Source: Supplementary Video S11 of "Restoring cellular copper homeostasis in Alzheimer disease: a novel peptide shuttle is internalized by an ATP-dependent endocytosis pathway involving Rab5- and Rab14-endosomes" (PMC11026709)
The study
The authors add AKH-αR5W4, a Cu(II)-binding peptide fused to a cell-penetrating peptide and designed to correct copper imbalance in Alzheimer's disease, to cultured cells and ask how it enters and which compartments it passes through, using drugs, siRNA and GFP-tagged Rab proteins as compartment markers.

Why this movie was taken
It is one of a set pairing the peptide with different Rab markers in PC12 cells, a neuronal cell model. Red is the peptide labelled with Rhodamine B (10 µM for 5 min, then washed out). Green is transiently expressed Rab7-GFP, a marker of late endosomes and of transport towards lysosomes. Live confocal imaging, single merged panel. The printed clock, time after wash-out, runs from 00:00 to 19:50 over 120 frames, so about 10 s per frame, although the caption says every 30 s. No scale bar.

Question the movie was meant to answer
Does the peptide signal coincide with Rab7-positive compartments in PC12 cells over time, and if so, where and when?

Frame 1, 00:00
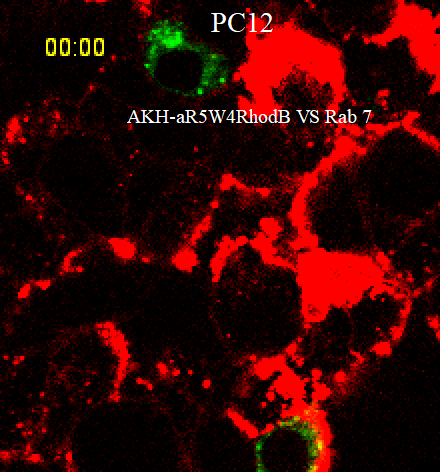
PC12 cells packed against one another have just had a five-minute exposure to AKH-αR5W4, whose arginine- and tryptophan-rich carrier should bind anionic surface glycans and lipids before uptake. In endocytosis generally, cargo enters early endosomes, which mature as Rab5 gives way to Rab7; Rab7 then recruits motor adaptors and tethers that move late endosomes along microtubules and fuse them with lysosomes. The experiment asks whether, and when, the peptide joins that route.

At wash-out most of the peptide still lies along cell borders, in thick sheets and clumps where neighbours meet, while most cell interiors, including the nuclei, remain nearly empty. Small peptide puncta in some cells are probably early endocytic vesicles, though membrane just above or below the focal plane could look similar. A few bodies are filled to saturation, perhaps heavily coated or leaky cells, or trapped aggregates.

Only two cells clearly express Rab7-GFP. One concentrates it in a juxtanuclear cluster with scattered vesicles, typical of late endosomes, and contains almost no peptide. The other carries it in a thin rim of cytoplasm around the nucleus, overlapping the peptide where it abuts a heavily coated border. Signal spread from that saturated coat could produce this overlap, so it does not yet show delivery to late endosomes.

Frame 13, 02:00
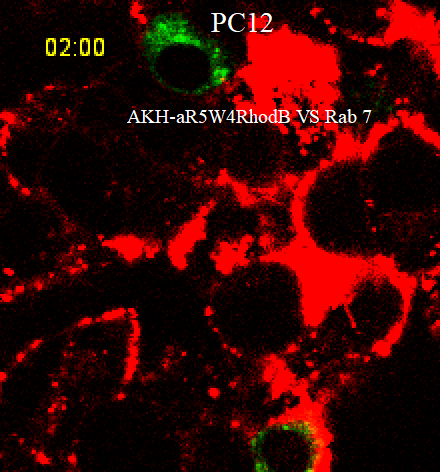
The peptide remains mostly on the cell surface two minutes after wash-out, and the late endosomes hold almost none. Thick coats persist where cells meet, and nuclei and most cytoplasm stay dark. Counting the loading period, cells may have had about seven minutes to take peptide up; another polycationic peptide overlapped Rab7 by only 19% after 15 minutes in breast cancer cells (PMC7663799), so sparse overlap is expected here. A few puncta already come and go away from the thick coats, in the large body to the right from 00:10 and under the round central cell's upper border, and are probably early endocytic vesicles or folded membrane.

The largest changes come together near the end of the interval: the hollow in the heavily loaded upper cell fills in, borders on the opposite side of the field become continuous beaded outlines, and the nuclear outline in the upper Rab7 cell changes. Such simultaneous changes across separate cells suggest a shift in focal plane rather than a burst of uptake, so the filled hollow is not evidence of sudden entry.

In that Rab7 cell, the juxtanuclear cluster looks broader. On the side facing the loaded neighbour, one small spot overlaps peptide around 01:10 to 01:20 and another, at the cell edge, at 02:00. Either could be a loaded endosome, but membrane-bound peptide beside a Rab7 vesicle would look the same. The lower cell's overlap still hugs its coated border.

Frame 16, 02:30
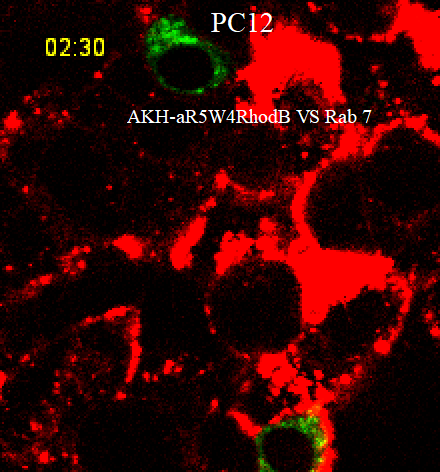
The peptide is still held mainly at cell borders, and no delivery to late endosomes can be established in this half minute. The main changes arrive together, within about ten seconds: the hollow in the heavily loaded upper cell reopens, continuous outlines on the opposite side of the field break into patches, and coat appears beside the lower Rab7 cell. Membrane traffic would not reverse so abruptly in separate cells, so this supports the earlier reading of a focal shift, now to a different depth.

The upper Rab7 cell keeps its juxtanuclear cluster, but the small spot that overlapped peptide is gone. The vesicle may simply lie outside this optical section, but it is now weaker evidence for a loaded endosome. In the lower cell, more Rab7-bearing cytoplasm is in view on the coated side, and its overlap with peptide is patchier yet still confined there. Some peptide could be in vesicles just beneath the membrane, but the adjacent saturated coat remains an equally good explanation.

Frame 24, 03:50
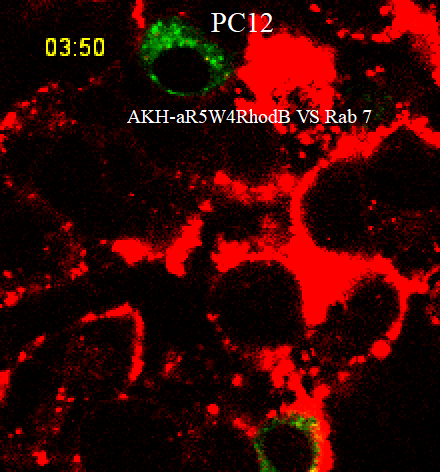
Peptide continues to enter cells sparsely, though most still coats their borders. The large body to the right is probably two abutting cells, since a faint, straight peptide-lined contact separates two dark nuclear profiles. Just inside the right-hand cell, close to this contact, one punctum persists from about 02:40 to 03:20, and by 03:50 several others lie there and deeper in its cytoplasm. The deeper ones are probably endocytic vesicles, as they lie too far from any border for signal spread; those beside the contact could be folded membrane. Similar puncta came and went here within the first two minutes, so this is not the start of entry. Without marker in these cells, their stage is unknown.

A peptide-lined strand that earlier crossed the oval profile beneath the thickest clump is a stub by 02:50 and gone by 03:40, so a fold or an edge between two cells has retracted or left the section.

In the upper Rab7 cell, a few tiny spots beside the nucleus and within the cluster now overlap peptide. They are the best candidates yet for loaded late endosomes, but they are faint. The lower cell's overlap still follows its coated edge.

The loaded cell's hollow refills gradually while faint Rab7-GFP emerges in a third cell beside it. New expression would not build up within a minute, so slow focal drift probably contributes and could also bring vesicles into view.

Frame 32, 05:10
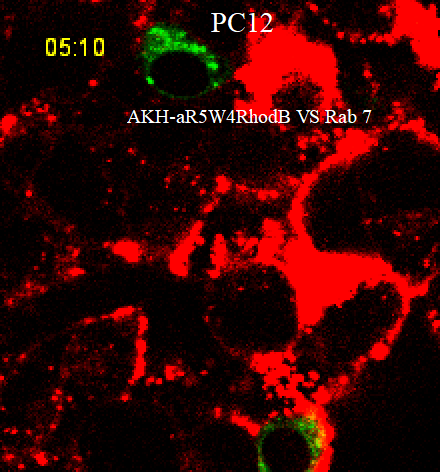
Peptide keeps entering cells in small amounts, and a few Rab7 compartments may carry some, but only intermittently. In the upper Rab7 cell, one or a few overlapping specks recur up to 05:00, most clearly beside the nucleus on the side facing the loaded neighbour at 04:30 to 04:40, and at the adjoining cell edge at 04:10 and 05:00. They could be small loaded endosomes moving through the section, or peptide vesicles passing beside Rab7 bodies. The late endosomes along the nucleus become brighter and more distinct from about 04:40, and at 05:10 they show no clear peptide. Because that moment follows an abrupt focal change, the absence says little about whether the earlier specks were loaded. The lower cell's overlap broadens slightly but still follows its coated edge.

In the round central cell without detectable marker, one or two puncta remain just inside the border, as they have since wash-out, consistent with early endocytic vesicles or folded membrane. The thick coat around it becomes granular and gapped over roughly the last half minute, perhaps through membrane remodelling or clump dispersal, though drift could contribute.

The loaded cell's hollow reopens and the third cell's faint Rab7 fades in the final ten seconds, again suggesting a focal shift that could hide or reveal vesicles.

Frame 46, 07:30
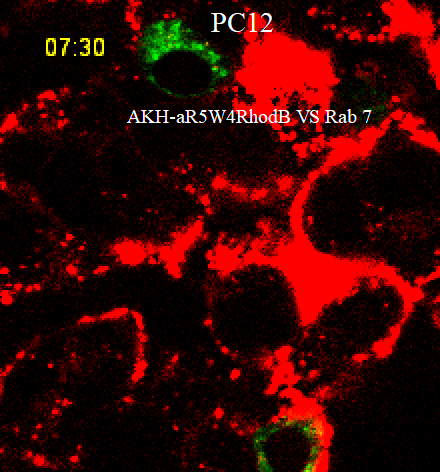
Peptide probably reaches a Rab7 vesicle here, on stronger evidence than any earlier candidate. In the upper Rab7 cell, beside the nucleus on the side facing the loaded neighbour, a short peptide streak along the cell's own edge touches a Rab7 body at 05:20 to 05:40; from 05:50 to 06:30 both signals share one compact spot that barely moves. Peptide may have come in from that edge and joined the late endosome by fusion or maturation, though a docked peptide vesicle would look the same at this resolution. A dark gap separates the compact spot from the neighbour's thick coat, so signal spread is unlikely. It is lost by 06:40, by movement or drift out of the section. At 07:30 a few fainter overlapping specks lie in the juxtanuclear cluster, where the average peptide signal is now about half as much again as in the first two minutes, consistent with slow accumulation.

Most peptide still coats cell borders. In the left cell of the abutting pair, a punctum sits just inside the coat from about 06:40, consistent with continuing uptake. The lower Rab7 cell's overlap remains tied to its coat. The loaded cell's hollow fills as the third cell's faint Rab7 returns, again pointing to focal drift.

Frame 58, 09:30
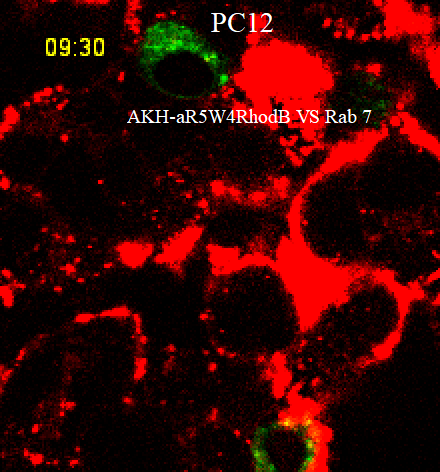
Peptide continues to enter cells sparsely, and one late endosome may now be holding some. In the upper Rab7 cell, a Rab7 body beside the nucleus, where the cluster tapers toward the loaded neighbour, carries peptide repeatedly from about 09:00 to 09:30 while staying within roughly its own width. It lies clear of the neighbour's coat, so delivery is a fair reading, although a peptide vesicle held beside it would look the same. By contrast, a brighter Rab7 body, one large late endosome or several clustered, sits at the edge facing the loaded neighbour through much of the interval with almost no peptide. Lying near a heavy coat therefore does not by itself load this compartment, nor does it create false overlap.

In the oval cell under the thickest coat, which lacks detectable marker, a small punctum holds much the same place inside the border from about 08:50 to 09:30, among fainter specks. It is probably an endocytic vesicle of unknown stage.

The lower cell's overlap strengthens along its coated edge, where spread remains possible. The clump above that cell narrows from about 08:30, through rearrangement, loss of peptide or focal drift. Because the third cell's Rab7 now strengthens and the loaded cell's hollow stays filled, a lasting change of focal depth probably contributes.

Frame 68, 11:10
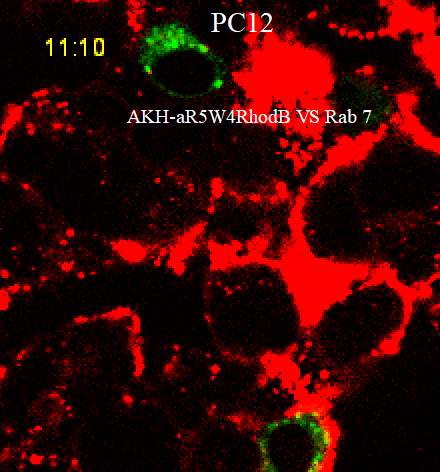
Peptide is probably held in at least one late endosome, and small peptide vesicles lie beneath the coat in other cells. In the upper Rab7 cell, the peptide-bearing Rab7 body beside the nucleus keeps nearly the same place until about 10:10, with both signals strongest at 09:50 to 10:10; at 10:20 peptide sits slightly to one side, then fades as focus changes. A vesicle docked on the Rab7 body remains possible, but a chance crossing would not last so long. At 11:10 discrete bodies surround the nucleus: one near the same site carries peptide at its margin, another on the side away from the loaded neighbour has a peptide spot against it, and the bright body at the edge has almost none.

In the oval cell, several puncta stand out within the interior around 10:40 to 10:50 and are gone by 11:10, just as a short row reappears inside the upper border of the round cell beside it. These are probably endocytic vesicles sampled at different depths, because the upper Rab7 cell's nuclear profile shrinks and re-expands over the same period.

The clump above the lower Rab7 cell widens, narrows and widens again, so its earlier narrowing was probably focal. That cell's overlap still follows its coat, but from about 10:00 fainter peptide also appears in the Rab7 rim on the opposite side. The dark nucleus between them argues against spread from the coat; peptide on that side's own membrane could still contribute.

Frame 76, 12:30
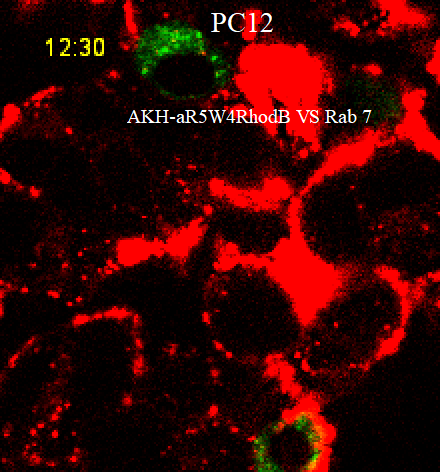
Late endosomes in the upper Rab7 cell continue to gain peptide locally rather than filling together. On the side of the nucleus away from the loaded neighbour, a peptide spot lies against a Rab7 body at 11:10 to 11:30, and both signals coincide there at 11:40 and again at 12:00. This order fits a peptide vesicle docking and then fusing, but a small change in depth could superimpose two neighbours. On the facing side, peptide-rich specks border Rab7 bodies from about 12:00, while the bright edge body stays almost free of peptide until about 11:50, then gives way to smaller spots, through dispersal or a depth change.

In the abutting cells to the right, one punctum that stays near the same place from about 12:00 to 12:30 lies on the faint contact between them, so folded membrane is as likely as a vesicle. Others lie well inside the right-hand cell, and several stand out in the oval cell at 12:30, while the row in the round cell is gone. These are probably endocytic vesicles, their stage unknown without marker.

The coat between the round cell's upper neighbours thins around 11:50, then thickens into a broad band by 12:30. With free peptide washed out, this is more likely sloping membrane entering focus, or local redistribution, than new binding. The lower cell's overlap is strongest along its coat, with fainter overlap persisting on the opposite rim.

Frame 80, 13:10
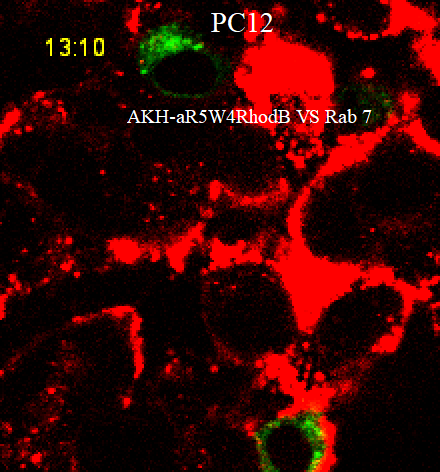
The right-hand cell of the abutting pair gives some of the steadiest evidence yet of internalized peptide: two or three puncta well inside its cytoplasm hold nearly the same positions until 13:00. They are probably endocytic vesicles confined there, since vesicles carried along microtubules would usually travel farther in that time. Two others that hold still lie on the faint contact with its neighbour and may be membrane. Only one bright internal punctum remains at 13:10.

That loss coincides with another probable focal shift. In the last ten seconds, a beaded border appears around a cell at the upper edge, the oval cell's interior puncta disappear, and the band above the round cell thins again, favouring sloping membrane over redistribution. The loaded cell's underside resolves more gradually into granules around dark gaps, perhaps packed vesicles or folded, coated membrane.

Most Rab7 signal still carries little peptide. In the upper Rab7 cell, a peptide-rich spot stays beside a Rab7 body on the facing side until 13:00, adjacent rather than merged, and is lost with the focal shift; a few specks overlap within the compact cluster. In the lower cell, more Rab7 is in view but overlap on the heavily coated side shrinks towards the coat, favouring adjacency or signal spread there, while the fainter overlap on the opposite rim remains.

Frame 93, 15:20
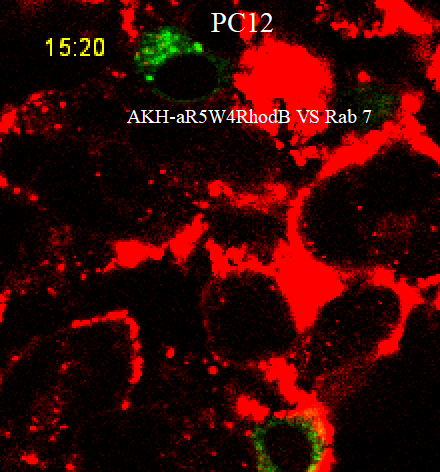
Peptide is building up in the late-endosome region of the upper Rab7 cell, though unevenly. From about 13:20 several specks within the juxtanuclear cluster carry both signals in nearly every view, and some recur at much the same places near its outer and central parts. The cluster's average peptide signal is about twice that of the first two minutes, while peptide elsewhere in the field has hardly changed, so slow delivery explains this better than background or general spread; focal shifts could exaggerate it. Two of the brightest Rab7 bodies, one on each side of the cluster beside the nucleus, still have almost none at 15:20, so loading is partial.

In the round central cell, which lacks detectable Rab7-GFP, a punctum inside the upper border keeps nearly the same place from about 13:10 to 15:00 and is lost by 15:20. It is probably an endocytic vesicle held locally in the cytoplasm, its stage unknown, though a membrane fold could look similar.

In the lower Rab7 cell, overlap broadens diffusely beneath the coat by 15:20, just as a peptide clump appears beside it and the loaded cell's granular underside is lost. This coincidence favours sloping, coated membrane entering focus over sudden endosome filling.

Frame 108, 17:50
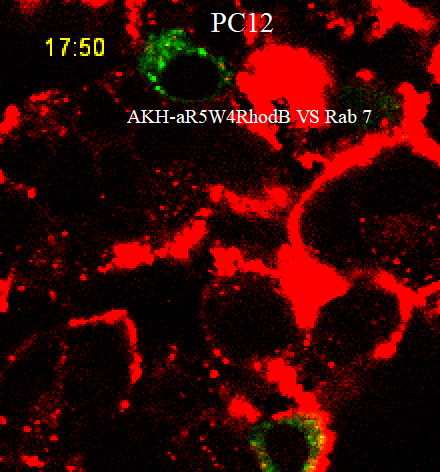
The late endosomes of the upper Rab7 cell now surround more of its nucleus, and some probably carry peptide. Discrete Rab7 bodies extend along the nuclear rim from about 15:40 and form a beaded arc by 16:40 that remains at 17:50. In other cells, motors move late endosomes along microtubules, so they may be spreading from the cluster, though a slightly different depth could also reveal them. On the side facing the loaded neighbour, one bead site carries both signals in most views from about 16:20 to 17:50, shifting by little more than its own width; a second joins it nearer the neighbour from about 17:10. Such persistence favours peptide within or attached to Rab7 bodies over chance crossings. Specks in the cluster also keep overlapping, while other bright beads have almost none, so loading is partial.

In the lower Rab7 cell, the diffuse overlap becomes granular along the coat, and the fainter overlap on the opposite rim persists. That rim is harder to blame on the coat, though its own membrane may contribute.

In the right-hand cell of the abutting pair, the dim granular peptide patch deep inside has roughly doubled since wash-out while the nearby nucleus stayed dark. It probably marks vesicles gathering beside the nucleus, although without marker their identity is unknown and focal drift may add to the gain. A punctum beside it comes and goes, consistent with movement through the section.

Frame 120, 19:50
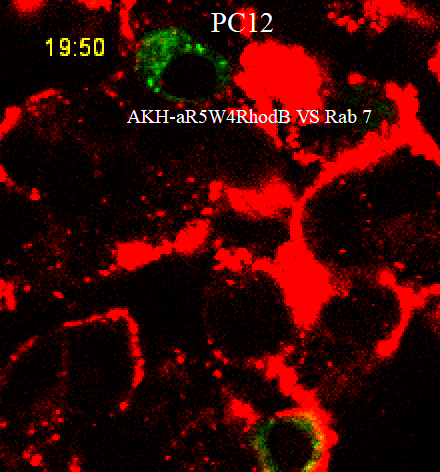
Nearly twenty minutes after wash-out, the cells still hold most of the peptide on their borders, with a small internal share, part of it probably in late endosomes. In the upper Rab7 cell, the two bead sites on the side facing the loaded neighbour carry both signals at 18:00 to 18:10 and 18:30, and two sites there do so again from 19:10 to 19:30, one still at 19:40. They fade when the section shifts, so one vesicle cannot be followed throughout, but repeated overlap at nearly the same place supports local delivery or stable docking. At 19:50 the overlap there is largely gone and faint overlapping specks lie in the cluster, while the brightest bodies beside the nucleus hold little peptide. The cluster's average peptide signal dips slightly as the third cell's Rab7 dims, probably a focal effect.

In the lower cell, overlap forms a crescent along the coat, and weak overlap on the opposite rim persists and slightly strengthens. Peptide in endosomes or on that side's own membrane could explain it.

In the right-hand cell of the abutting pair, puncta recur close to the contact, first as a pair and by 19:10 to 19:50 as a loose row parallel to it. They are probably endocytic vesicles, though membrane folds at the contact could look similar. Much of the internal peptide may sit in Rab7-negative endosomes, which this movie cannot test.

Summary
PC12 cells bind AKH-αR5W4 strongly at their surface, probably because its cationic, tryptophan-rich carrier attaches to anionic glycans and lipids, and take only a little inside over twenty minutes. Thick coats line cell contacts from 00:00 to 19:50 while nuclei stay dark. Internal puncta are present from the first minute and recur throughout, mainly in the right-hand cell of an abutting pair and in the round and oval cells. Some lie on or beside borders and may be membrane folds; deeper ones are probably endocytic vesicles. A granular patch deep in that right-hand cell roughly doubles in signal, consistent with vesicles gathering there.

In endocytosis generally, cargo reaches late endosomes as Rab5 is exchanged for Rab7. In the upper Rab7 cell, average peptide in the juxtanuclear cluster also roughly doubles by 15:20 to 17:50, while peptide in unlabelled cytoplasm barely changes. Late endosomes form a beaded arc by 16:40, and some beads carry peptide. Focal shifts hide and reveal vesicles, so exact amounts and rates are uncertain.

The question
Yes, but for a small share of the peptide. Most stays on borders and never coincides with Rab7. In the upper Rab7 cell, overlap is almost absent at first and grows slowly. One spot beside the nucleus carries both signals from 05:50 to 06:30, after peptide first touched the Rab7 body at 05:20. Another holds its place from about 09:00 to 10:10. Facing-side beads overlap in most views from 16:20 to 18:30 and again at 19:10 to 19:40. Several specks overlap in the cluster from 13:20. Fine peptide and Rab7 patterns match weakly, but better than when one is displaced. The brightest Rab7 bodies remain nearly empty, so loading is partial. Docked vesicles would look the same, so delivery is probable rather than proven. In the lower cell, overlap on the heavily coated side may be signal spread, but weaker overlap on the opposite rim persists from about 10:00. Sparse early overlap is plausible: another polycationic peptide overlapped Rab7 by 19% at 15 minutes and 42% at one hour in breast cancer cells (PMC7663799). Two clearly expressing cells and one plane cannot establish general timing.

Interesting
First, surface peptide outlasts wash-out by nearly twenty minutes, mostly at cell contacts. Retention is clear; its cause is not. Cells may hold peptide on glycans, or aggregates may be trapped between them. Heparinase, a heparin or trypsin wash, and a membrane dye would separate these.

Second, one upper cell is heavily loaded from 00:00 while its neighbours' interiors stay nearly empty. It could be leaky or dying, or simply thickly coated, since its hollow opens and fills with focal depth. I have low confidence in any one cause. A viability dye, z-stacks and unsaturated exposure would test it.

Third, peptide accumulates near the nucleus although bright Rab7 bodies stay nearly empty. In the companion Rab14 movie, peptide coincides clearly with marked vesicles from the first view, so much of it may pass through Rab14 or other Rab7-negative compartments; different cells and expression levels make this a guess. Two markers in one cell, endogenous Rab7 staining, a longer chase and a known endocytic cargo would distinguish these.

